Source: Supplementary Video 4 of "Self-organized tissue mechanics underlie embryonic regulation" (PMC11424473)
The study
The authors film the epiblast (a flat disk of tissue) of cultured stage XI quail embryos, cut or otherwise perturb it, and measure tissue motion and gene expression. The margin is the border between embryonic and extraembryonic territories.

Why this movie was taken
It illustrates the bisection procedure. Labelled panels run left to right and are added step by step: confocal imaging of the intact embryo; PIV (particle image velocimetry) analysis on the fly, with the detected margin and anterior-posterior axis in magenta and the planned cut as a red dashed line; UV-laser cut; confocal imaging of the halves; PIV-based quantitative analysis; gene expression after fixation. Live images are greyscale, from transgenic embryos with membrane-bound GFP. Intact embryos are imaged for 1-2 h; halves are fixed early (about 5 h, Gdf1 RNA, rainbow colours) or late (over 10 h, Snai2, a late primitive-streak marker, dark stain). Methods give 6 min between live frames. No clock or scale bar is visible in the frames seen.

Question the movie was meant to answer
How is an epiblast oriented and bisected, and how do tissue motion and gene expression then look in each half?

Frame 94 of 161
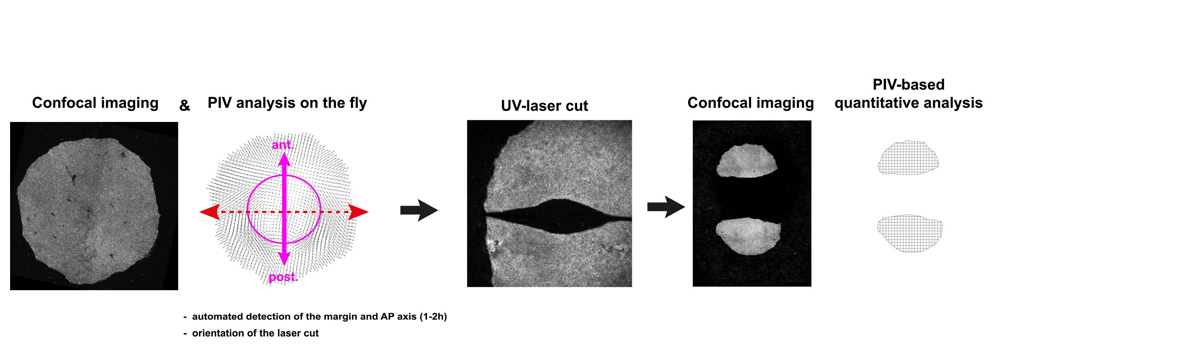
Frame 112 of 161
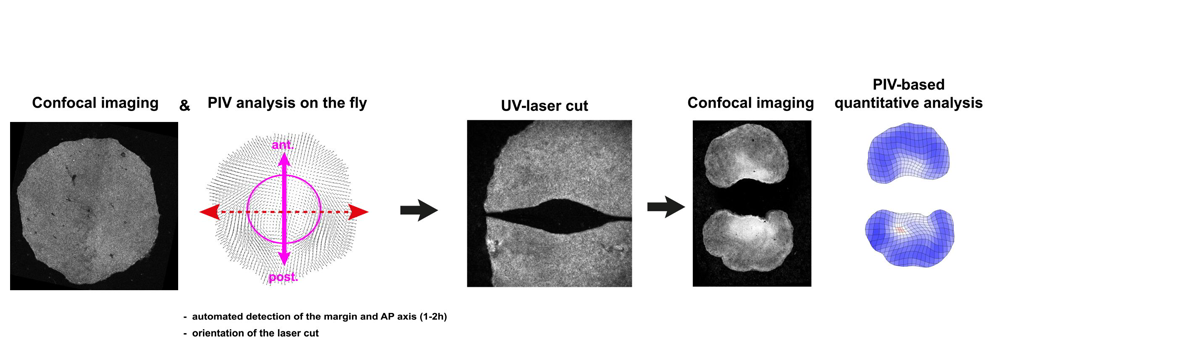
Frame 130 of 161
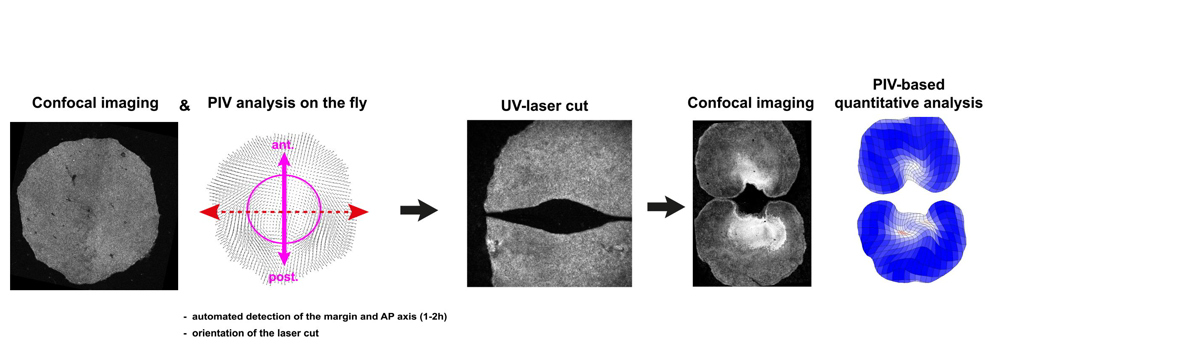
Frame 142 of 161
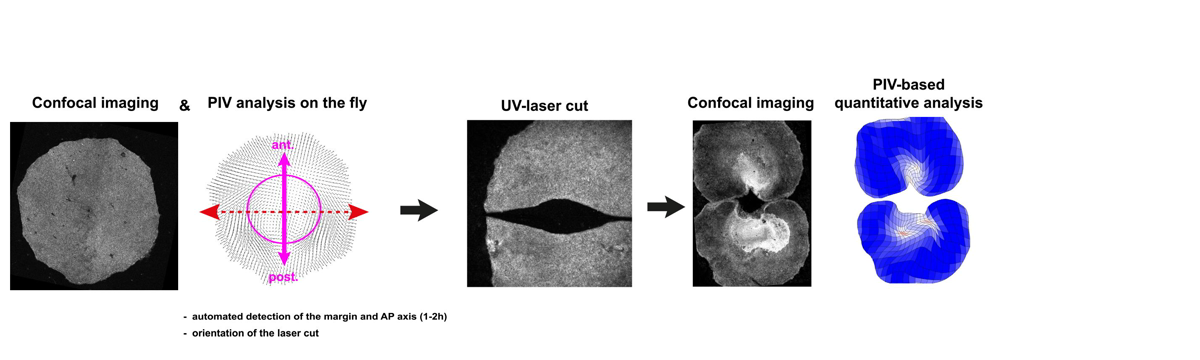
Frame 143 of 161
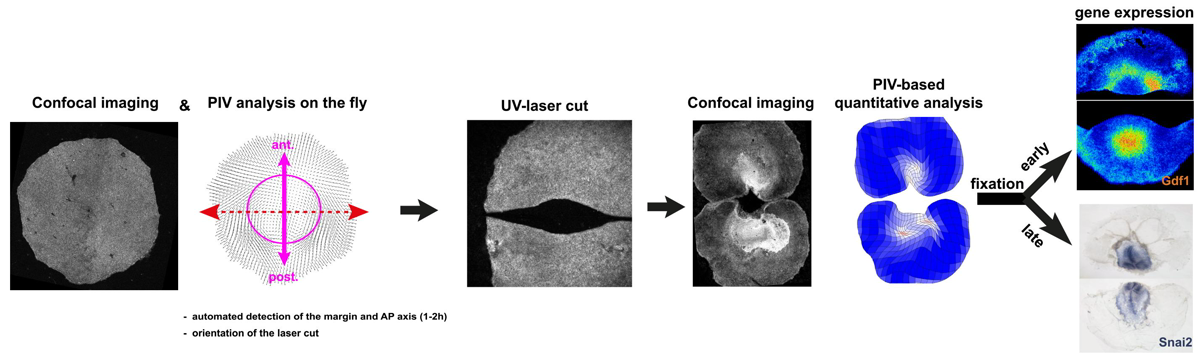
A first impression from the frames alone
Each half may be turning its open arc of margin back into a nearly closed ring. Seen: the embryonic cut edge hardly advances while the lateral flanks curl around it, so the recess narrows to a notch and the bright embryonic region becomes enclosed by expanding tissue. Inference: the two severed ends of the margin are carried toward each other, giving each half a smaller, nearly closed margin. This could help a half regulate geometrically: cut-adjacent margin, where the anterior Gdf1 sample peaks, would end up near the midline. It could also explain how a one-sided early Gdf1 peak precedes a roughly central late Snai2 domain beside the cut (frame 143), although these are different samples. The notes treat wrapping mainly as spreading or possible contact, not as rebuilding of the margin's topology.

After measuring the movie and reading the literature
Spreading flanks curl around cut embryo halves
After a quail embryo disk is cut in two, the spreading outer tissue of each half curls past the cut and narrows the gap, but measurements do not show that this rebuilds a ring of margin or decides where a new body axis forms.

The tests that would settle this come first: marked margin ends, and Gdf1 and Snai2 in the same half with and without wrapping. Neither can be run on this movie. The tests that could be run mostly speak against a rebuilt ring.

What is seen is real. In both halves of the one filmed embryo (2 of 2) the recess at the cut narrows as the flanks curl round it: from 31 to 7 px in the anterior half and 32 to 21 px in the posterior half, 5 px above its floor, frames 112-142. The anterior floor is not still; it advances about 8 px after frame 121.

Whether margin ends approach is much less clear, since the margin is not marked. Anterior points a quarter of the way along the cut approach in all three flow variants, but by anything from 8% to 66% (31 px to 28.5, 22 or 10.5). Points slightly further out separate (43 to 61 px). Posterior points disagree between variants. The virtual arc nearly doubles, so no 'smaller' ring forms. In other movies, 1 of 4 tracked halves shows clear approach, the free posterior half of Video 5, and there the embryonic disk is bulging outward. The with-epiboly half of Video 3 narrows its recess late while its tracked points do not approach (60 to 64 px), so a narrowing notch is a poor stand-in for margin ends.

The simplest account is spreading of the outer tissue round a slower cut edge. The paper's model draws such hooked flanks in Fig. 3d,e. The cause is untested in this embryo, and narrowing in the half whose rim was uncoupled shows that an intact original edge is not essential.

The regulatory idea is weaker still. The one-sided Gdf1 image in frame 143 is the Video 3 half in which epiboly was cut away (correlation 0.976, against 0.63 and 0.60 for the alternatives). It is not an early stage of the filmed condition. The paper finds no SNAI2 in 8 of 8 straight-cut anterior halves with epiboly and streaks in 5 of 5 without; with epiboly, streaks need an oblique cut. Extended Data Fig. 4a-d, cited with this movie, draws an oblique cut, though the movie draws a perpendicular one. An oblique cut is therefore a simpler candidate for central Snai2, unproven here. The supplement also lets fixed ends sustain tension as a loop does.

What remains new is small: a measured narrowing and an uncertain anterior approach. The practical lesson is that this procedural movie pairs samples from different conditions.

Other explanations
1. The margin re-forms a nearly closed ring that helps regulation: about 6%. For: the anterior quarter points approach in 3 of 3 flow variants. Against: outer points separate; the posterior half is inconsistent; 1 of 4 halves in other movies shows approach and that one not by wrapping; the arc grows. Straight-cut anterior halves with epiboly, which also spread round the cut in the example, are SNAI2 negative in 8 of 8, while 5 of 5 without epiboly form one or two streaks. Tests it needs: marked margin ends, and Gdf1 and Snai2 in the same half with and without wrapping; neither can be run on these data.
2. Contraction or bending at the cut edge draws the ends together: about 14% as the main cause, plausible as a contributor. For: weakly deformed or red zones near the cut. Against: the anterior quarter-to-quarter edge length stays 31.4 to 32.3 px while its chord falls, so it bends rather than shortens.
3. For the central Snai2 only: residual posterior margin from an oblique cut. The text says ectopic streaks with epiboly form only after oblique cuts, and Extended Data Fig. 4a-d, cited with this movie, draws an oblique cut and a Snai2-positive anterior part. Against: the movie draws a perpendicular cut, the two Snai2 pictures look different, and identity of embryos is unproven.
4. Tracking error: may explain much of the spread in end distances; it cannot explain the directly segmented narrowing.

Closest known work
PMC11424473 (source, passages and figures opened) is nearest: same flank curling, in experiment and model, with epiboly read as opposing ectopic axes. Left as new is only the measured recess narrowing and the uncertain anterior end distance.
PMC12137940 (passages opened): epiboly against contraction of the embryo proper sets chick embryo size; ablated edge cells re-differentiate and resume epiboly. Intact or confined embryos, not bisected halves, in what I read.
PMC9490332 (passages opened): edge cells crawl on the vitelline membrane and expand the blastoderm; no half-embryo wrapping in what I read.
PMC4371885 and PMC9270967 (search abstracts only): Pitx2/cVg1 twinning and marginal-zone induction.

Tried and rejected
First anterior track started on the title band, redone in a check. Zero forward-backward error is a numerical inversion check, not validation. Specks include apparently fixed dirt, so they did not validate the flow. Half-depth recess widths were replaced by fixed-height widths. First Gdf1 search covered the wrong region, corrected in a check. Some Video 3 without-epiboly points slipped. The figures are not in the sandbox, so Extended Data Fig. 4 was compared by eye only.

